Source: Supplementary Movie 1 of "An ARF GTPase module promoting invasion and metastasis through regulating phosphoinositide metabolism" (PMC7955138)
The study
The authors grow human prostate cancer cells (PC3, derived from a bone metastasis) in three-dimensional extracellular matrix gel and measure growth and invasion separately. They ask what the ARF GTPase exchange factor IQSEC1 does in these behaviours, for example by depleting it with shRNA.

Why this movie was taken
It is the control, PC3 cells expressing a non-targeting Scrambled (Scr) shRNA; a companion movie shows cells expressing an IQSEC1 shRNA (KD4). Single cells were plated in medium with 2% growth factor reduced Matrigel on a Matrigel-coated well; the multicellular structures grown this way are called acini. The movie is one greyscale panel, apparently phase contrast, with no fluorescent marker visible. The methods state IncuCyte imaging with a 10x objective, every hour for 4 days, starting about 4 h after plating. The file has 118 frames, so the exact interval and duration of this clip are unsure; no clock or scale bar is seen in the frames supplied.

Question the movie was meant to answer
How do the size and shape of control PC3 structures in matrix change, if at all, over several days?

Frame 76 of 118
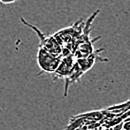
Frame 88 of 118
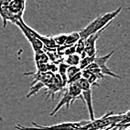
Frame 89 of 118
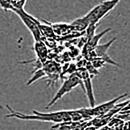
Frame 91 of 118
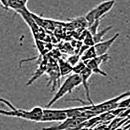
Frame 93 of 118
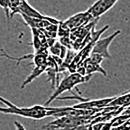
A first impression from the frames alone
Two structures extend processes toward each other before they join. Seen: the acinus has a long process toward this neighbour at frame 76. At frame 77 the neighbour also has a process reaching into the same gap, so that the two tips nearly face each other. By frame 81 a continuous link is present, later wide enough for cells. Reciprocal outgrowth is stronger evidence for guidance than one process happening to hit a target. Established: contractile cell groups in fibrous gels can align matrix between them and guide outgrowth; whether laminin-rich Matrigel does this as well is less clear. A shared chemical cue or chance in a crowded field remains possible.

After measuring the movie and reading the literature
Facing cell processes precede a bridge, guidance unproven
In one pair of prostate cancer cell balls, one sends a long thin process to the other, which briefly puts out a short process just before they join; the short one seems to withdraw rather than form the join, and the first ball sends processes in many other directions, so this single event cannot show that they guided each other.

What cannot be tested comes first. This is one acinus and one partner, the partner is mostly outside the crop, and the other movie makes no long processes. Guidance needs directions across many acini and a view of the gel, and neither is available.

What is seen is this. From frame 73 the control PC3 acinus extends a thin process toward the upper-left structure; its tip is 7, 17, 29 and 36 px beyond the body at frames 74 to 77. At 77 the neighbour shows a process about 12.5 px long, its tip about 6 px from the other. No such process is found in 26 of 27 earlier frames where the neighbour's rim is visible, though often only a few rows are in view. So the first reader was right that two processes faced each other, in 1 pair and in 1 frame.

The join was misdescribed. It is continuous at 78 rather than 81 and meets the neighbour's right shoulder, while the neighbour's own process has become a separate wedge to the left, with only bristles left at 79. Docking of the acinus process on the body is the simplest reading; fusion and sliding between frames remain possible.

Does it indicate guidance? The acinus carries about seven process sites round its edge. Of 33 tip detections in frames 68 to 77, 4 lie within 30 degrees of the neighbour against 5.5 expected, and random rotation does as well in 39% of trials, with or without weighting by length. Against my reading, the process toward the neighbour was the longest before contact, and the neighbour responded, if it did, only when the tip was near. Two other contacts, at frames 57-63 and 80-81, show no clear facing pair. Two specks beside the acinus show no bulk matrix pull, but they are not in the gap.

I withdraw my earlier suggestion that contact stabilises the process: one of three contacts was lost by the next frame, and an upper-right process site was detected in 20 of 21 frames with no target in view.

The paper shows protrusions and chains in several figures, and its Reporting Summary notes that crowding causes merging of cysts; facing outgrowth is not described where I looked. Bridging between HeLa aggregates on Matrigel is published, as is remote attraction of muscle cells with added collagen.

My view: probing in many directions 55%, a short-range response by the neighbour 20%. Full-field movies at intervals of minutes, scored over many pairs, would decide.

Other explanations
1. Short-range response of the neighbour to the nearby tip (about 20%). For: no gap process in 26 of 27 visible pre-contact frames, then one at 77 when the tip is about 6 px away, withdrawing at 78. At 80 fine bristles appear on the lower strand near where a process lands at 81. Against: the neighbour also makes bristles at 79 and a process pointing elsewhere at 88, so its own onset of protrusion may simply coincide. Untested: fine filopodia, chemistry, intermediate times.

2. Long-range mechanical guidance by aligned matrix (about 10%). For: known in collagen-containing gels. Against: two specks about 60 px apart beside the acinus kept their separation within about 1 px, where matching was good, through frames 50-89, and sites are not concentrated toward the neighbour. The specks are not in the gap, and there is no positive control for strain.

3. Shared diffusible cue or crowding (about 10%). Cannot be separated with one acinus and no marker.

4. Artefact or overlap at different depths (about 5%). Jitter is rejected by registration; the processes are many SD above background. Overlap in projection could imitate near-contact in one plane.

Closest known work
Nearest: PMC7091513 (opened). HeLa cells on Matrigel form bridges between aggregates, modelled with remote attraction plus contact force. Same: cancer cells, Matrigel, time-lapse, bridging across a gap. Differs: motile single HeLa cells; no facing thin processes from PC3 acini in the passages read. What is left as new: one frame of facing outgrowth in one PC3 pair.

PMC9424768 (opened): airway smooth muscle on Matrigel plus 0.5 mg/ml collagen I; directional migration and branching connections through actomyosin, integrin beta1 and N-cadherin. It cites separated tissues growing toward each other since 1929 and force communication among mammary clusters. Differs: cell type and added collagen.

PMC3972096 (opened): MCF10A; fibre alignment at protrusions and neighbouring cells joining in collagen, while added Matrigel impairs reorganisation. This weakens the mechanical reading here.

PMC2862707 (opened): PC-3 spheroids in Matrigel turn stellate and invade as chains with transient cell-cell contacts. Same cells and gel; no facing outgrowth in the passages read.

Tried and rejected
Splicing: none in the frames concerned. Jitter as cause of the neighbour process: rejected. Concentration of processes toward the neighbour: not found, with or without length weighting (p 0.39 both; one acinus, low power). Matrix pull: not detected, specks outside the gap, no positive control. Reciprocity at two other contacts: not clear in either. Contact stabilisation: not supported by the counts and withdrawn. KD4 as a negative control: not usable, as it makes no long processes. The detector failed from frame 89, when bodies merged; at 78 its upper-left length includes the neighbour rim, and it missed the upper-right process, which is visible there.

